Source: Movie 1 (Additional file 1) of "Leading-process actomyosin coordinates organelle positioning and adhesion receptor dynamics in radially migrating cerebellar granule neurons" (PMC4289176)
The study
The authors culture cerebellar granule neurons from postnatal day 7 C57BL6 mice, which migrate along glial fibres in the dish. They use time-lapse imaging to ask how organelles and adhesions behave during migration, and what part myosin II and F-actin play in this.

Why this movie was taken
It is part of the basic description of the Golgi apparatus in migrating neurons, with no drug added. Teal is cyan fluorescent protein with a nuclear localization signal (nucleus); yellow is GalNAcT2-YFP (Golgi apparatus). The glial fibre is not labelled. One field, both channels overlaid, with intensity scales at right. Spinning-disk confocal; the methods describe 10 µm z-stacks of 13 sections, but how they are displayed here is not stated. One frame about every 1 min 40 s, 17 frames, about 26 min; clock in hours:minutes:seconds. Scale bar 10 µm.

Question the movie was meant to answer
Where is the Golgi apparatus relative to the nucleus as a neuron migrates, and how do the positions of the two change over time?

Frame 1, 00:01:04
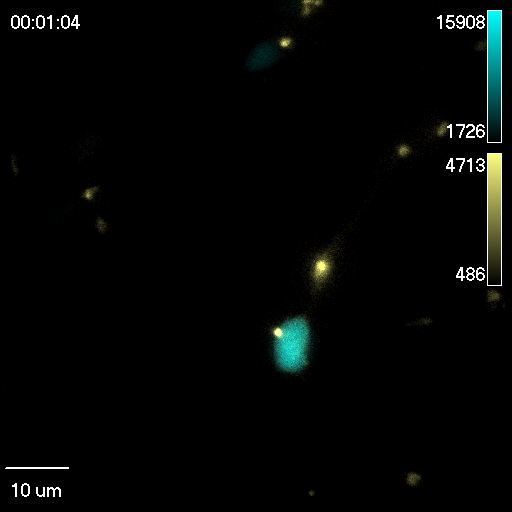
A cerebellar granule neuron migrates along a glial fibre by extending a leading process and moving its cell body after it, with the nucleus as the largest cargo. Microtubules, actin filaments and myosin II move and position that nucleus. The Golgi, which sorts membrane and adhesion proteins for delivery, usually gathers near the centrosome. In granule neurons, both are reported to enter a swollen proximal segment of the leading process before the nucleus follows (PMC5331215), which led to the idea that they guide or pull it. This movie tests the Golgi's position in undisturbed cells, using GalNAcT2-YFP for Golgi membrane and nuclear-targeted CFP for the nucleus.

The central neuron has an oval nucleus, about 8 µm long, and Golgi marker in two places. One compact spot sits against the nuclear flank, toward one end. A second, with a diffuse halo, lies roughly 9 µm beyond that end, and a faint thin process runs on from it for about 20 µm. The halo is probably the swollen base of this neuron's leading process, holding its Golgi, though a neighbouring cell's Golgi is possible. On the first reading, the Golgi is split between the nucleus and a site ahead of it, unless the flank spot belongs to a neighbour. A dimmer neuron nearby has a single spot beside one end of its nucleus. One frame cannot show the direction of travel.

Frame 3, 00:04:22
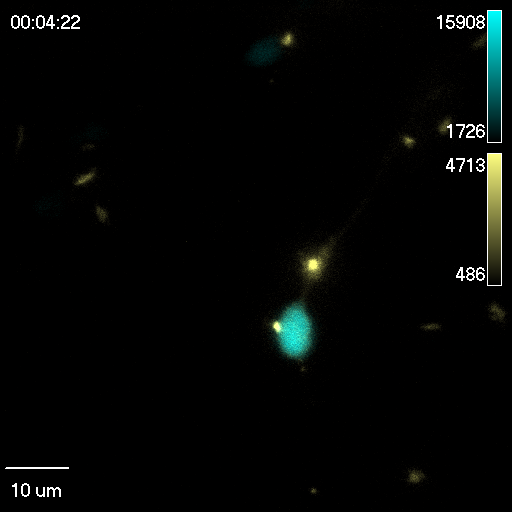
The neuron is moving its nucleus toward the process that contains the forward Golgi, so this is the leading process. The nucleus advances about 2 µm, nearly all of it in the second half of the interval (about 1 µm/min), and its front end becomes more tapered. The forward Golgi shifts sideways but makes little forward progress, so its distance from the nuclear tip shrinks from about 9 to 7 µm. The flank Golgi lags, and the nucleus slides past it by about 1 µm. A tiny Golgi-marker spot emerges behind the nuclear rear, having moved about 1 µm the other way, and a faint thread there marks a trailing process.

The nucleus therefore moves independently of the Golgi, which argues against a rigid link between them. Its force probably comes from microtubule motors or from actomyosin pulling ahead or squeezing behind, none of which is labelled. A faint strand now joins the halo to the nuclear tip, strengthening the case for a swelling of this neuron's own process. Far ahead, the same process widens into a faint fan, probably a growth cone or a second swelling, so this neuron may be both extending its process and moving its nucleus.

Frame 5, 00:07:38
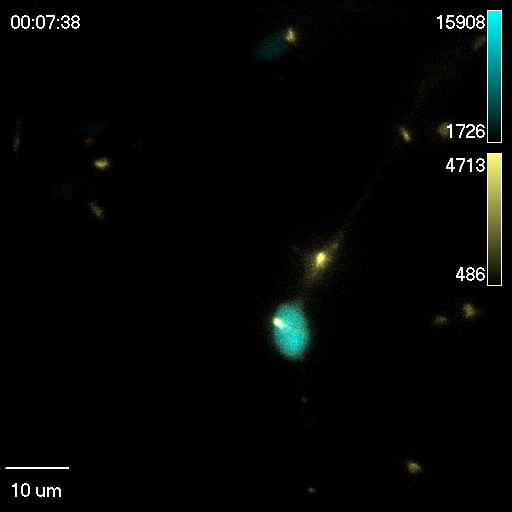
The nucleus has paused while the forward Golgi moves on, reversing the previous interval. The forward Golgi advances about 1.5 µm along the leading process, reopening its gap from the nuclear tip to roughly 8.5 µm, but the nucleus makes almost no net progress. Far ahead, the faint widened part of the process also moves outward by about 5 µm, so the process itself is probably extending. The swelling around the Golgi stretches into a spindle, with its rear tail reaching toward the nucleus. This fits the two-step cycle in which the process and its contents advance before the nucleus catches up, although one alternation does not establish a cycle.

The flank Golgi now overlaps the nucleus and lengthens across it, probably lying on its surface as the nucleus tilts slightly. The tiny rear spot travels about 5 µm backward from a stationary nucleus, either as a Golgi-derived carrier or carried by a growing trailing process. The dimmer neuron moves its nucleus about 1 µm toward its single Golgi, which stays just ahead. A fainter neuron off to the side moves its nucleus nearly 4 µm, and the bright Golgi about 7 µm ahead of it, probably its own, moves as far.

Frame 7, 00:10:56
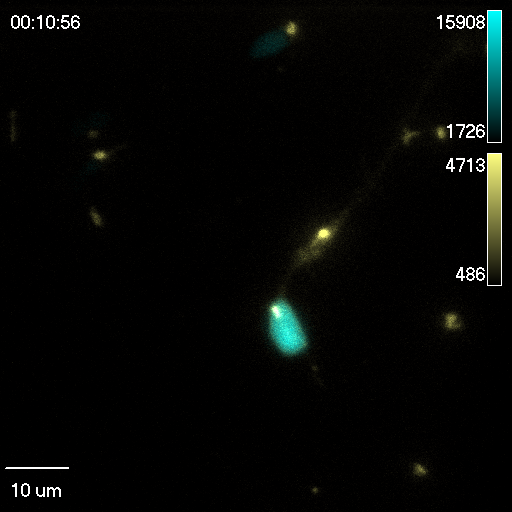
The neuron is spreading its Golgi forward while the nucleus stays almost in place. The forward Golgi advances about 4 µm at a fairly steady 1.2 µm/min, but the nuclear centre moves less than 1 µm, mostly sideways, and the gap from the nuclear tip grows to roughly 12 µm. The nucleus tilts and tapers, so its front end now meets the thin strand from the swelling, as if being drawn or guided into the process. The flank Golgi also moves, about 2 µm along the nucleus to its front end, so it no longer merely lags. The swelling is narrower than the nucleus, favouring a dilation of this neuron's process over a separate cell.

The fainter neuron to the side shows the other half of the cycle: its nucleus elongates and covers about 5 µm (roughly 1.7 µm/min) toward the Golgi ahead, which moves only about 1.5 µm, so the separation falls from about 7 to 3 µm. There, the nucleus catches up with a Golgi that went first.

In the central neuron, the rear spot reverses, returning about 5 µm toward the nucleus together with the faint strand's end. Trailing-process retraction now explains it better than one-way carrier transport.

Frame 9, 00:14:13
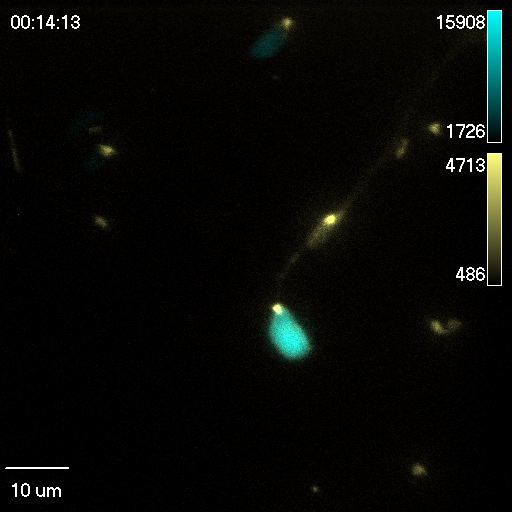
The neuron now has Golgi membrane directly ahead of its nucleus, mainly because the nucleus slips backward. The nucleus recoils by about 1 µm in the first half, then stops, while the Golgi beside it barely moves and ends up capping its tapered tip. This Golgi is probably anchored to something other than the nuclear surface, perhaps the centrosome and its microtubules, which are unlabelled.

The forward Golgi advances about 2.5 µm, faster in the second half, and its gap from the nuclear tip widens to roughly 16 µm. The strand between them becomes thinner and beaded, so this advance is not visibly pulling the nucleus. So long a separation does not require two cells: in other untreated neurons of this study with an actin-labelled outline, a single Golgi runs about 15 µm or more ahead of the nucleus inside one leading process. What is unusual here is the second compact Golgi beside the nucleus, which could be a fragment of this cell's Golgi or a neighbour's.

The trailing process shortens to a stub and then disappears, which supports retraction without any forward nuclear movement yet. In the dimmer neuron, the Golgi advances about 1 µm while the nucleus largely stays put. In the faint side neuron, the nucleus now abuts the Golgi it was approaching.

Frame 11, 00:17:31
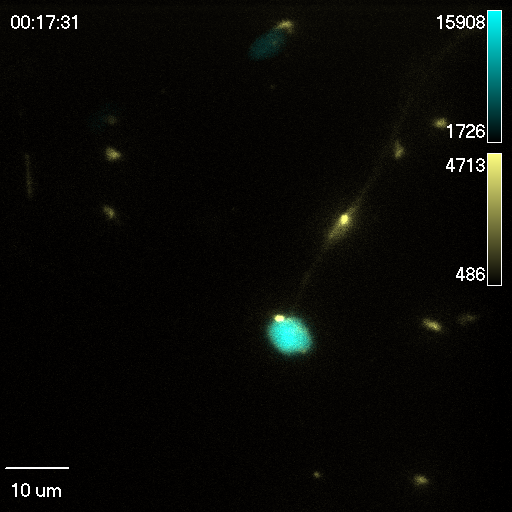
The neuron's nucleus relaxes and begins to turn without moving forward. Its centre stays put, but in the second half the long axis swings by roughly 30 degrees away from the strand's direction and the outline shortens from about 8.5 to 7 µm. The tapered front end is lost, so force or confinement on the nuclear front has probably eased, although a tilt in depth could also shorten the outline. The Golgi beside it drops back about 1.5 µm with the retreating surface but stays on the side facing the strand, so the nucleus turns beneath it rather than carrying it round.

The forward Golgi moves about 2 µm, mainly sideways, so its gap from the nucleus grows only slightly, to about 17 µm. The strand straightens early and now approaches the nucleus beside the nearer Golgi rather than at it. A process under tension would straighten like this, yet the nucleus does not follow; a passing neighbour's trailing process remains possible.

In the dimmer neuron, the Golgi spreads across the front of a nearly stationary nucleus.

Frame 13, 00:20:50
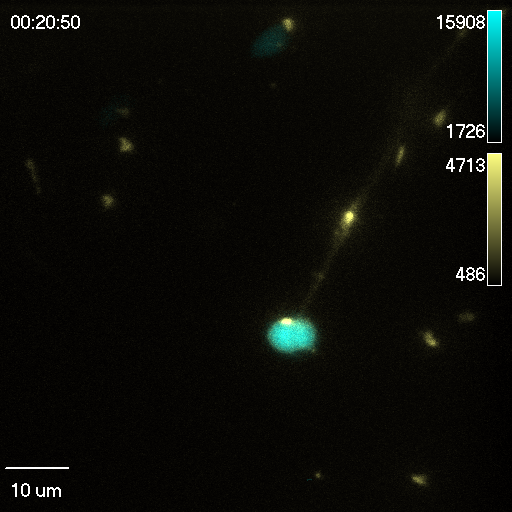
The neuron turns its nucleus further without advancing it. The nuclear centre shifts less than 0.5 µm, but the long axis swings by another 30 degrees or so, until it lies more across the strand's direction than along it, most of the turn coming early. In granule cells, kinesin-1 acting on the nucleus is reported to rotate it and help it pass narrow spaces (PMC11310688); motors are unlabelled here. The Golgi beside it slides about 1 µm the opposite way and sits on the flank facing the strand. Because it moves against the nuclear turn, the Golgi is not simply carried on the envelope, which supports an anchor outside the nucleus.

The forward Golgi stalls, with under 1 µm net movement, and its gap stays near 17 to 18 µm. Golgi-marker signal now extends farther back along the straight strand, with a small, nearly stationary bead. This could be membrane spreading rearward in one shared process, but a neighbour's trailing process fits too.

A faint neuron to one side moves its nucleus and Golgi together by about 2 µm, with the Golgi on the leading flank, so coordinated movement also occurs here.

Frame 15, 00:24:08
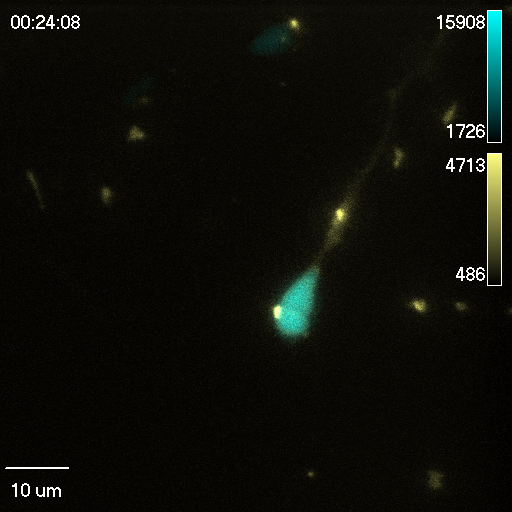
The neuron now drives its nucleus into the leading process, toward the forward Golgi that went ahead of it, and the nucleus passes its adjacent Golgi. A narrow CFP-containing nose about 2 µm long first forms where the strand meets the nucleus, while the rear stays put. The body then follows quickly, stretching into a teardrop 10 to 11 µm long. Its tip advances about 7.5 µm overall and its rear only about 2.5 µm. That front-first order favours local pulling, probably by microtubule motors or by actomyosin ahead, where traction before cell-body movement has been measured in migrating neurons (PMC5331215); squeezing through a narrow opening could also make a nose.

The adjacent Golgi shifts about 2 µm and ends on the rear half of the flank, so it is not what leads. The forward Golgi moves about 1.5 µm, mostly sideways; nuclear advance closes the gap from about 18 to 10 µm. The tip tapering into the strand strongly supports the strand as this neuron's process, and hence the forward Golgi as this neuron's, though a neighbour's Golgi on the same path is still possible.

In the faint side neuron, the nucleus moves about 5.5 µm while its Golgi moves under 4 µm, so the nucleus draws level with it.

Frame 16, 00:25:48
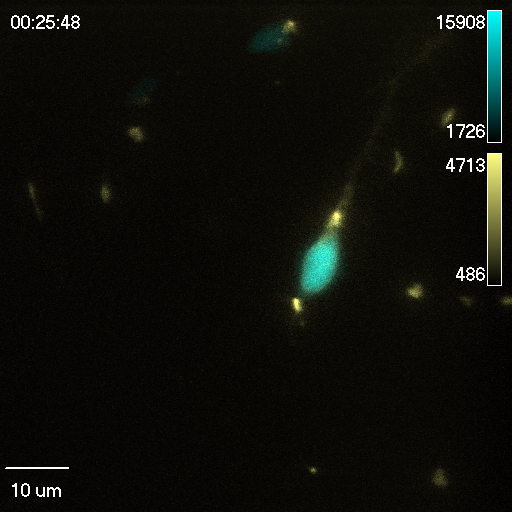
The neuron completes its nuclear jump, catching up with the forward Golgi and leaving its adjacent Golgi behind. The nuclear centre advances about 7.5 µm in 100 s (about 4.5 µm/min, the fastest step so far). The rear moves slightly farther than the tip, roughly 7.5 against 6.5 µm, so the teardrop shortens a little into a 9 to 10 µm oval. Pulling from ahead followed by elastic recovery would do this, as would actomyosin squeezing from behind. The adjacent Golgi follows only about 3 µm and now trails the nuclear rear by about 1 µm, with faint signal behind it that is probably cytoplasm still retracting.

The forward Golgi barely moves, so nuclear advance alone cuts its gap from about 10 to 3 µm. The nucleus now occupies the space where the rear of the swelling lay, which favours one shared process: a Golgi that entered the process first and a nucleus that followed. A neighbour being caught up on the same path would look similar.

The Golgi beside this nucleus has gone from front to flank to rear, so that portion need not lead for the nucleus to advance. The other neurons change little.

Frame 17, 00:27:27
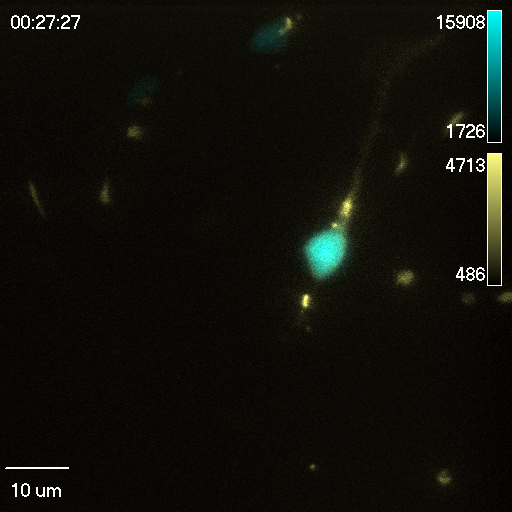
The neuron's nucleus slows and rounds up after its jump, with one Golgi still ahead of it and the other falling farther behind. The nuclear centre advances only about 2 µm in 99 s (about 1.3 µm/min, versus 4.5 before). The rear gains about 3 µm and the tip about 1 µm, so the oval of 9 to 10 µm becomes a broader, angular profile about 8 µm long. Elastic recovery as the stretching force eases would explain this, although nuclear rotation could contribute.

The rear Golgi shifts about 1.5 µm, mostly sideways, and its gap from the nucleus widens to roughly 3 µm, so any link to the envelope is loose. The forward Golgi advances about 2 µm and lengthens, with a small separate spot now at the nuclear front. That spot probably split from the forward Golgi, favouring one shared process without excluding a neighbour.

By the end, this nucleus has closed on the Golgi in the leading process without passing it, and has overtaken the Golgi that once capped its front. The forward Golgi fits the usual Golgi-first order; the rear one shows that not every nearby Golgi element leads, unless it belongs to a neighbour. What moves the nucleus remains unlabelled.

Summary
A migrating granule neuron sends Golgi membrane into its leading process, pauses, then moves its nucleus after it. Here the nucleus edged forward about 2 µm by 00:04:22, then made little net progress until after 00:20:50. Meanwhile the Golgi-bearing swelling in the process advanced, opening a gap of about 17 µm by 00:17:31, the far part of the process moved outward, and a trailing process extended, then retracted by 00:14:13. The nucleus recoiled, rounded and turned about 60 degrees between 00:14:13 and 00:20:50, while a second Golgi beside it moved from flank to front tip and back to the flank.

By 00:24:08 the nucleus had pushed a narrow nose into the strand and stretched into a teardrop. It jumped about 7.5 µm by 00:25:48, closing to about 3 µm behind the forward Golgi, then slowed and rounded by 00:27:27, leaving its adjacent Golgi about 3 µm behind. Waiting, elongation and rounding suggest force builds and is released in episodes. Its source, probably microtubule motors or actomyosin, is unlabelled, and one jump does not establish a cycle.

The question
The Golgi in the leading process stays ahead of the nucleus throughout. It advances several micrometres while the nucleus waits, and the nucleus then catches up without passing it: the Golgi enters the process before the nucleus. Ownership of this Golgi is probable rather than proved, but the strand leads to the nuclear nose and the nucleus moves into the swelling. A faint side neuron shows the same order, its nucleus closing from about 7 to 3 µm behind a Golgi between 00:07:38 and 00:10:56, and the dimmer neuron keeps its Golgi in front. Other untreated neurons of this study, with an actin-labelled outline, carry a single Golgi about 15 µm or more ahead.

The relation is not fixed. The Golgi beside the central nucleus sits on the flank (00:01:04), overlaps it (00:07:38), caps its front (00:14:13), returns to the flank (00:20:50 to 00:24:08) and trails (00:25:48 to 00:27:27). If it is this cell's, its Golgi is split and only part of it leads. Another faint neuron's nucleus also draws level with its Golgi. Few cells, and no test of cause.

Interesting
1. The neuron may divide its Golgi between soma and leading process, supplying membrane at two sites. The other neurons with an outline show one compact Golgi in the process, so the Golgi beside the nucleus could instead be a neighbour's; its long contact with the nuclear edge favours this cell; moderate confidence. Sparse labelling with a membrane marker would identify the owner, and photobleaching one Golgi would test exchange.

2. The nucleus turns across the process, deforms nose-first, then rounds. This could reflect rotation by motors followed by local pulling from ahead, or squeezing through a narrow entrance. The shape change is clear; the cause is uncertain. Imaging myosin II, F-actin and microtubules, with laser cuts ahead of or behind the nucleus, would separate these, and altering lamin levels would test elasticity.

3. The trailing process retracted roughly ten minutes before the jump. Rear release may permit later nuclear movement, but one event could be coincidence; low confidence. Imaging adhesions and membrane in many cells would test the timing, and locally strengthening or releasing rear adhesion would test cause.

